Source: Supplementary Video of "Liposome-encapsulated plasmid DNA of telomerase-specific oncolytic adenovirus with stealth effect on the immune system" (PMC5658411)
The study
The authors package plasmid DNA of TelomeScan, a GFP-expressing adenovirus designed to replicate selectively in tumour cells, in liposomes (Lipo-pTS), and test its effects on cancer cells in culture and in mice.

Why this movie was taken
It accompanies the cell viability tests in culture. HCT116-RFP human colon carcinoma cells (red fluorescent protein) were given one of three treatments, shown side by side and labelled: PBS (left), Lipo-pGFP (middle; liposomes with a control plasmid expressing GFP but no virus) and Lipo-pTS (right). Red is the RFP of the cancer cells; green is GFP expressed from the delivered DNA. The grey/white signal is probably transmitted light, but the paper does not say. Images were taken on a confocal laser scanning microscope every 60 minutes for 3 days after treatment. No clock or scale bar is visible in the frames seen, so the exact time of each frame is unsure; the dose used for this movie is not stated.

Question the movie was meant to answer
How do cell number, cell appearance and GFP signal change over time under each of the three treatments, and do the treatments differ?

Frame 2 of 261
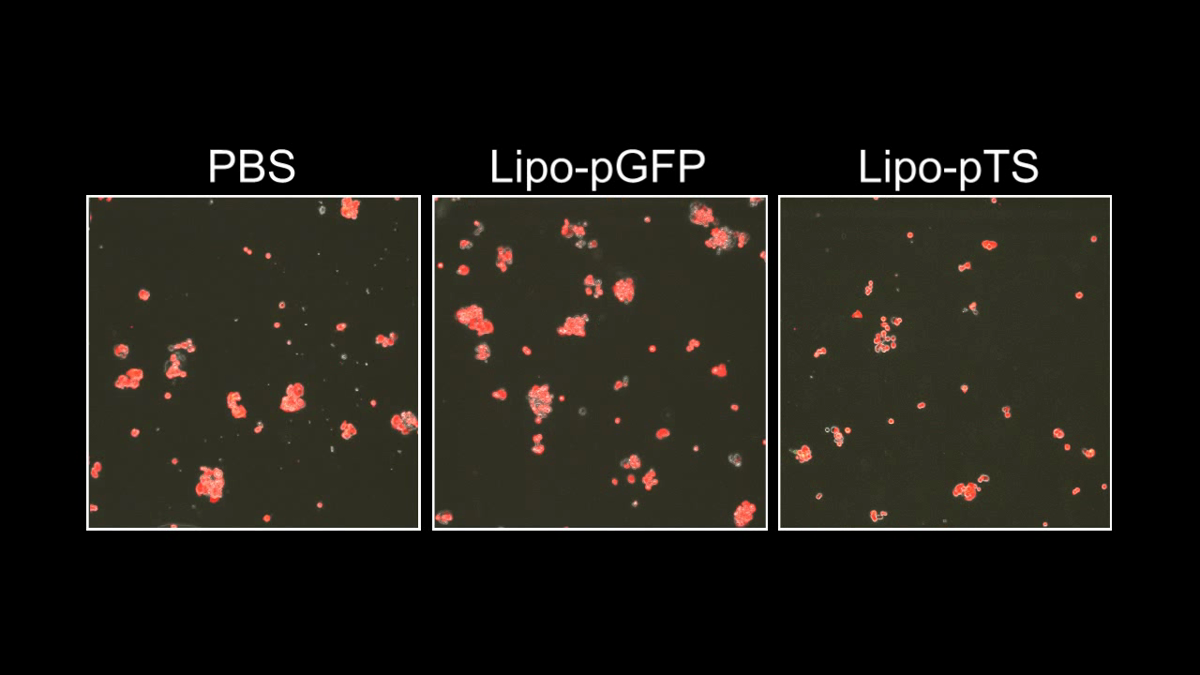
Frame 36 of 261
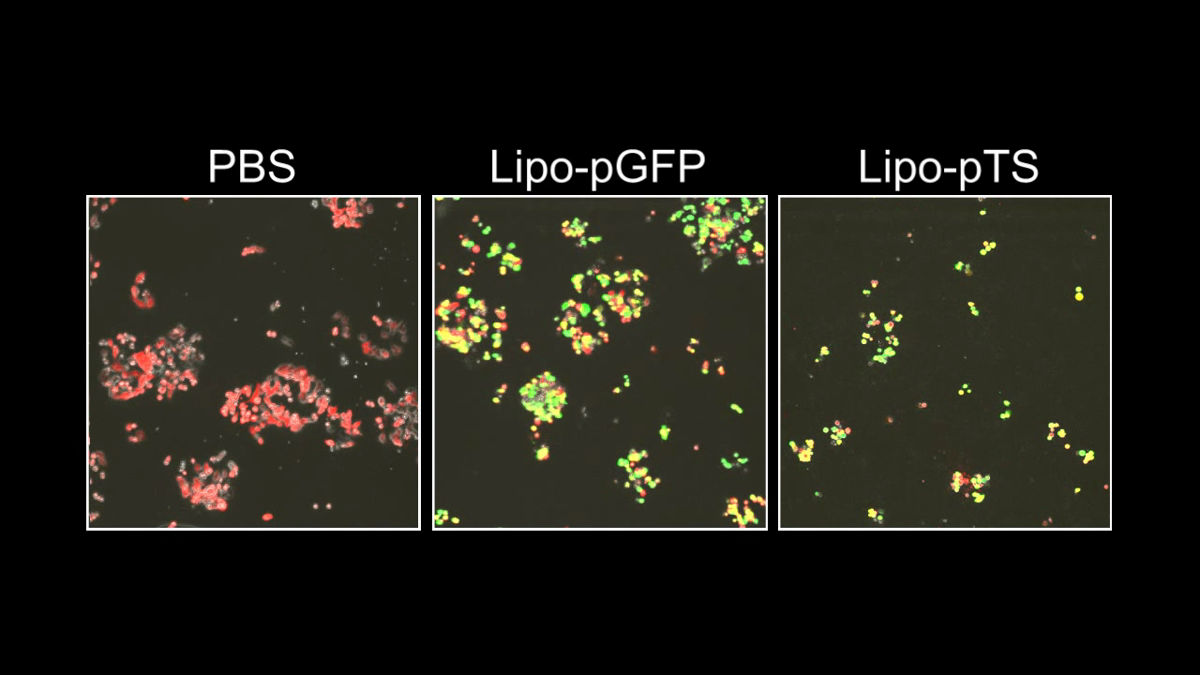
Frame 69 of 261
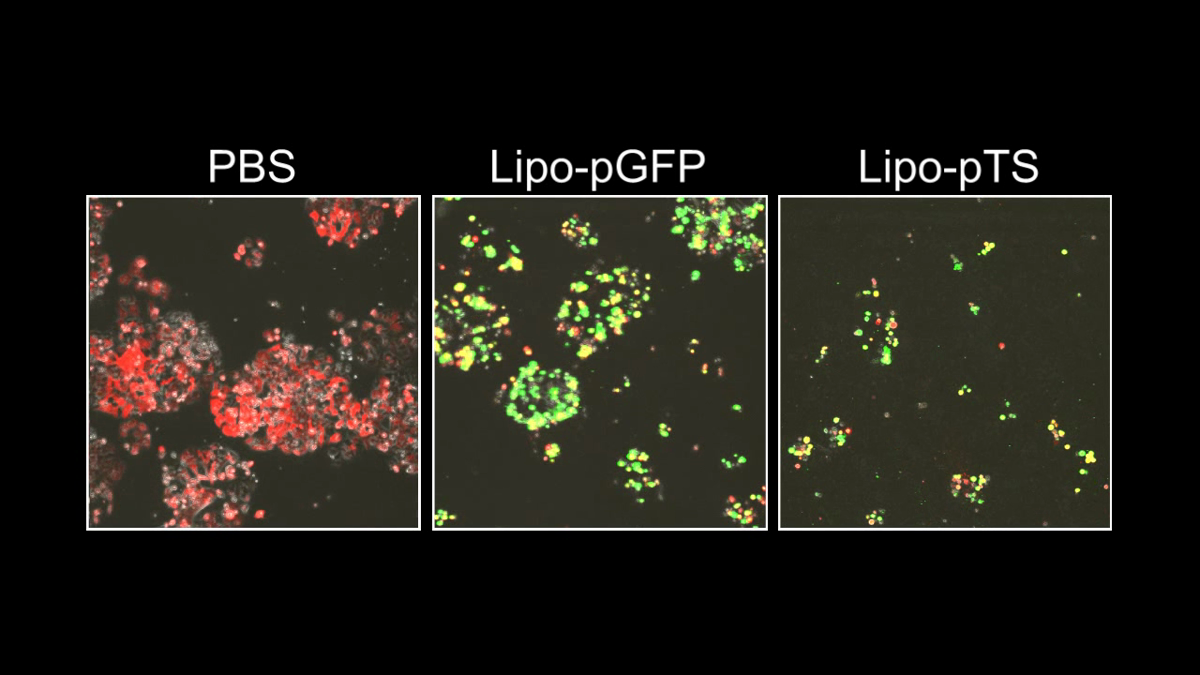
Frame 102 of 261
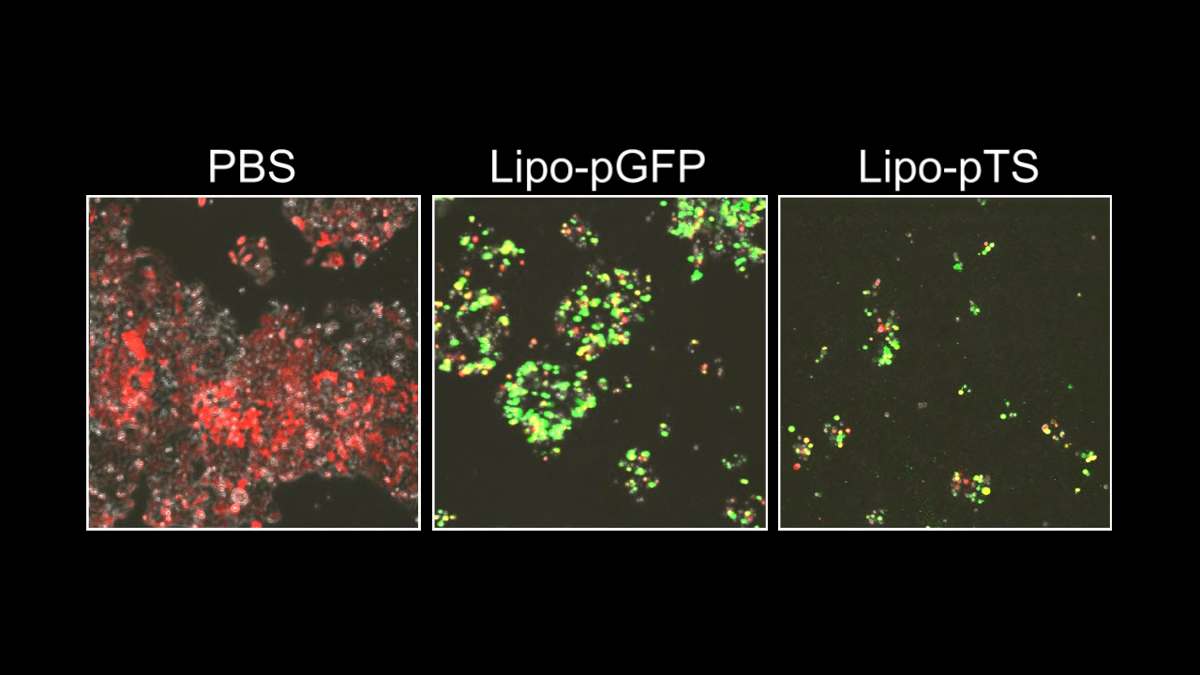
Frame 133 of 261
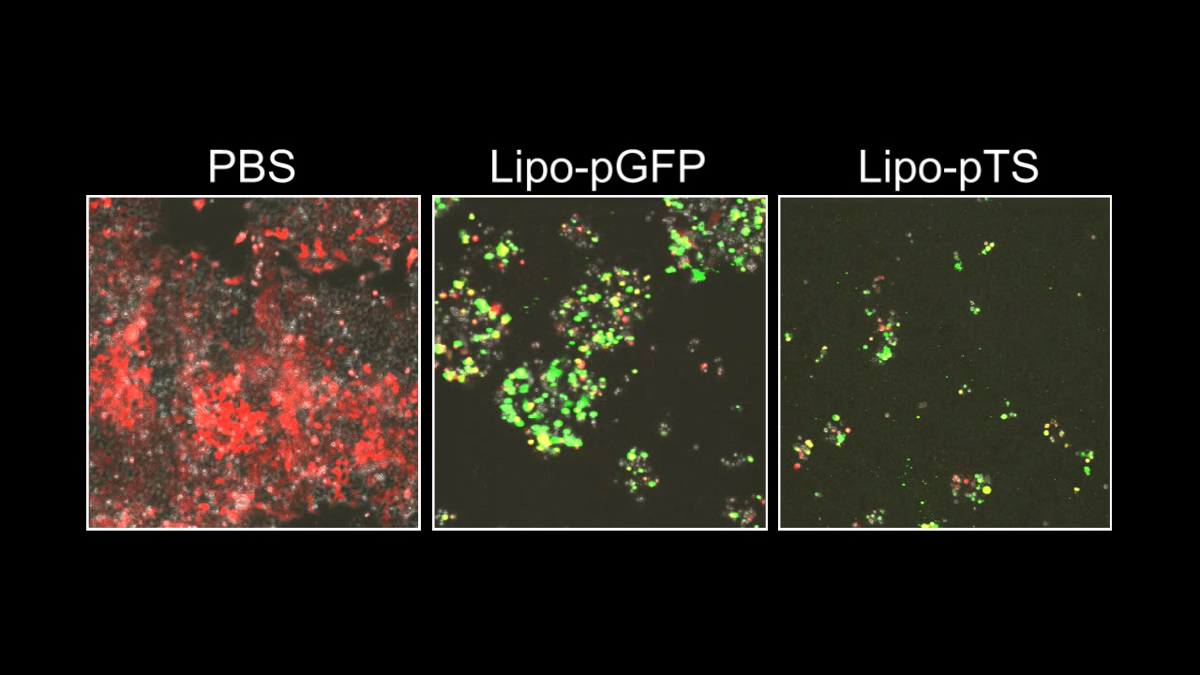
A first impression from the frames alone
Survival after control-liposome treatment depends on starting cluster size. Seen: small Lipo-pGFP clusters stall and later lose both reporters, while large ones in the same well expand and merge. Under PBS even single cells and pairs multiply, so small size alone is not the cause. Inference: neighbour contact or shared survival factors may protect cells from transfection stress, or cells in small clusters, with more exposed surface, may take up more liposome each. A steep dependence would confound any comparison of virus and control in unevenly seeded wells, including this one, because Lipo-pTS started with small clusters only.

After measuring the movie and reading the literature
Small cell clusters stall after control liposome treatment
In one filmed field, 9 of 10 separate small groups of cancer cells given virus-free control liposomes had not expanded after about a day while all 7 large groups had, but some large clumps stalled later and the reason is untested.

What could not be tested comes first: there is one field per treatment, no second movie, and no marker of death, division or lipid uptake. What follows is area growth in a single field.

Lipo-pGFP is the virus-free control, which the paper says slowed growth 'very mildly'. At about 24 h (frame 46), 1 of 10 separate small groups (under 300 px, perhaps one to five cells) had expanded 1.5-fold, against 7 of 7 large groups (p=0.0004). In PBS it was 7 of 9 and 6 of 6. The gap is not created by merging: at frame 36, single-seed groups alone show it (medians 1.12, n=11, against 1.53-2.32, n=4; p=0.0015), and PBS does not. Isolated small clusters round up, fade and stay put.

Several measurements go the other way. Without grouping, size and growth are only weakly related (rho 0.23, p=0.27 at frame 46), and by frame 126 11 of 16 small seeds had been absorbed and cannot be scored. Three of the eight largest seeds barely expanded. Nor is reporter loss a mark of small clusters: nearly all of the Lipo-pGFP panel loses both colours late while its area rises. So the dependence is a tendency, and 'survival' is an inference.

Cause is untested. A lottery in which each cell has a five to ten percent chance of surviving, plus loosening of compact clumps, accounts for small clusters failing and for 5 of 8 large seeds growing. It is sensitive to assumed cell size, and the gap appears early, by frame 24. Contact protection and uneven dosing stay open. Higher uptake in small clusters gains little: their green share is slightly ahead at frame 12 but behind by frame 20, and GFP is expression, not dose.

The practical point is a partial confound. Lipo-pTS started with less cell area (4,792 against 11,453 px) and mainly small groups. Among small groups, Lipo-pTS and Lipo-pGFP do not differ at frame 46 (medians 0.99 and 1.01, p=0.96). Among large groups, Lipo-pTS expanded less at frame 36 (1.29-1.65, n=4, against 1.53-2.74, n=8; p=0.008), which favours a viral effect, but not clearly at frame 46 (p=0.18) or 126 (p=0.11), and Lipo-pGFP has the larger clumps. The video alone is therefore weak evidence for virus-specific killing; it does not touch the paper's XTT, E1A or mouse data. Fig. 2b divides out liposome harm.

Fig. 2c shows these clusters without comment. Founding-number effects are known in untreated cancer cells (PMC6695196); new here is only their appearance under control lipofection, in one field.

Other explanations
1) Contact or shared-factor protection (reader's idea). For: early gap; association with clump depth (rho 0.77 at frame 46, grouped). Against: 3 of 8 largest seeds fail; depth and size not separable; ungrouped association weak; no rescue test. About 0.25.
2) Local liposome excess or other position effect. For: isolated failing clusters, and two of the three failing large clumps, lie low or right; fold falls with distance down the field in one version (rho -0.38, p=0.03); small clusters near growing colonies are unscorable. Against: size association also in the right half (rho 0.66, p=0.03, n=11; left half at the same frame rho 0.66, p=0.16, n=6); the 747 px failure lies upper centre. About 0.2.
3) Higher uptake per cell in small clusters (reader's idea). Small early lead for it (green share 0.069 vs 0.025 at frame 12, no correlation); against it by frame 20 (0.21 small vs 0.31 large, rho +0.48). GFP shows expression, not lipid dose, so not excluded. About 0.1.
4) Segmentation or grouping artefact. Merging moves growers into large groups, but single-seed groups alone keep the gap at frames 24 and 36 (p=0.002) and PBS does not show it. About 0.05.

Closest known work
Nearest, opened at passages: PMC6695196: BT-474 cells seeded at 1-20 per well grow faster per cell with more starting cells (Allee effect). Same: growth depends on founding number. Differs: untreated cells, wells rather than clusters, no lipofection.
PMC13155136, opened at passages: clonogenic growth in several cancer lines departs from single-hit Poisson. Same: lottery versus cooperation. Differs: dilution assay, no transfection.
PMC10711006, abstract in search, keyword read without match: liposomal transfection causes apoptosis. Same: virus-free lipofection harms cells. Differs: no cluster-size analysis seen.
PMC8923455, search abstract only: autocrine factors can produce Allee effects in a model.
Left as new: only that, in one field, the size dependence appears under control lipofection and not under PBS. Eight searches found no such report; search covers titles and abstracts only.

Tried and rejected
Fixed Voronoi territories: invaded by neighbours and misleading late (in PBS they give rho -0.92 at frame 126); reported as evidence against, not used as the main measure. Strict isolation at frame 60: left no large Lipo-pGFP cluster and only two PBS clusters; in that version small Lipo-pTS clusters of 100-300 px expanded slightly MORE than Lipo-pGFP (p=0.03). Rim-versus-core GFP: confounded by stacked cells and edge halo. Frames 1, 260, 261 excluded (different display). About half the frames are near-duplicates, so frames are not independent. P values treat clusters in one field as independent and are not corrected for multiple tests.

